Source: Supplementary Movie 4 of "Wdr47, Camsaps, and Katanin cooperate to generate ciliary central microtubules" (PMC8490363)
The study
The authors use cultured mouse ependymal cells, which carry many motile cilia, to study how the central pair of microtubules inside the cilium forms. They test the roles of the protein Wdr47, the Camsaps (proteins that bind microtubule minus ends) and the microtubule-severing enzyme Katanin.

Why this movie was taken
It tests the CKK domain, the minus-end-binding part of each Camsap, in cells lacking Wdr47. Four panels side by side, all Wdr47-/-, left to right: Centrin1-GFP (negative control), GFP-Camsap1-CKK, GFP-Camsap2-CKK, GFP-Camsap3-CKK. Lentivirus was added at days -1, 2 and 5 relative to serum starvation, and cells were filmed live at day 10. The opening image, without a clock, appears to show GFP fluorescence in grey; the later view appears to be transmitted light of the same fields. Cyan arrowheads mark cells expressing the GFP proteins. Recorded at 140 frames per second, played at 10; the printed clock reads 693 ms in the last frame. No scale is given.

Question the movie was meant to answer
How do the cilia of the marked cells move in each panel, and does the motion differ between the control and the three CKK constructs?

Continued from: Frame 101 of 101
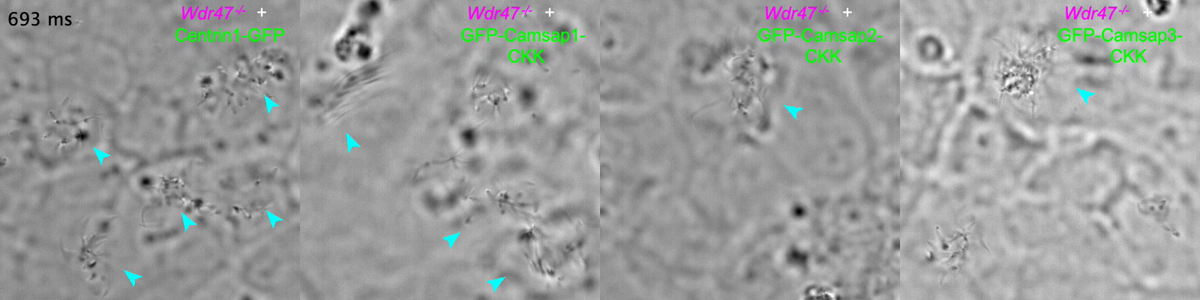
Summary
Each ependymal cell bears many cilia on basal bodies. Dynein slides the nine outer doublets to bend each cilium, and in other work losing the central pair turns a whip-like beat into a rotatory one (PMC12979858). The fluorescence still shows uneven expression, with Centrin1-GFP in basal-body-like patches. From 7 ms to 693 ms, tufts in all four cultures moved, so these Wdr47-lacking axonemes retain working dynein.

Control cilia circled their bases, always the same way around, at about 11-16 turns per second; the smallest tuft made about ten turns of roughly 68 ms. Unmarked tufts beside the Camsap1-CKK and Camsap3-CKK cells circled too, at about 11-14 per second. The clearest Camsap1-CKK bundle repeated one sequence every 42 ms, near 24 per second: long at a shallow slant, bowed, steep, nearly end-on, then re-extended within about 14 ms. The lowest Camsap1-CKK cell did likewise about every 60 ms, while the middle tuft stayed disordered with circling cilia at its edge. Camsap3-CKK cilia came into parallel along one axis about every 42 ms throughout (for example 280, 322, 581, 630 and 672 ms). The Camsap2-CKK tuft beat at about 24-26 per second without visible circling, along a path I could not trace.

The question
The motion does differ. All five marked control tufts contain cilia that travel continuously around their bases, which is rotatory beating. The clearest and lowest Camsap1-CKK tufts and most of the Camsap3-CKK tuft show no such one-way travel; their cilia align and swing in phase along a fixed axis. Camsap2-CKK also lacks the circling and beats faster than the controls, but with weaker alignment, so its stroke is less certain. Exceptions are the middle Camsap1-CKK tuft and one slowly circling cilium at the flank of the Camsap3-CKK tuft. Planar beating is therefore the best reading for most marked CKK cilia, and unmarked neighbours in the same fields that still rotate act as internal controls. A strongly tilted cone seen from the side remains possible for the clearest bundle. Cells are few and central pairs are not visible, so structural rescue is not shown here.

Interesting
1. Coordination does not seem to follow GFP brightness. The brightest Camsap1-CKK tuft is the disordered middle one, while the clearest bundle lies in a dim area. Excess CKK might disturb microtubules, or only expression timing may matter. Confidence is low, since focus affects brightness and the circling edge could belong to a neighbour. Test: measure GFP and beat in many cells, then image central pairs in those same cells by electron microscopy.

2. The clearest Camsap1-CKK bundle beats in an asymmetric loop, gathering slowly and re-extending in about 14 ms. This is probably a stroke and recovery, but could be a tilted rotation. I am confident of the recurrence, not its cause. Test: track labelled ciliary tips in three dimensions at higher speed.

3. Neighbouring Camsap1-CKK cells beat steadily at different rates, about 42 and 60 ms per cycle, and circling tufts are slower still, at roughly 63-90 ms. Fluid coupling may be too weak to synchronise cells, or central-pair restoration may differ. Confidence is high for the difference, low for its cause. Test: vary viscosity and compare frequency with the fraction of cilia containing central pairs.

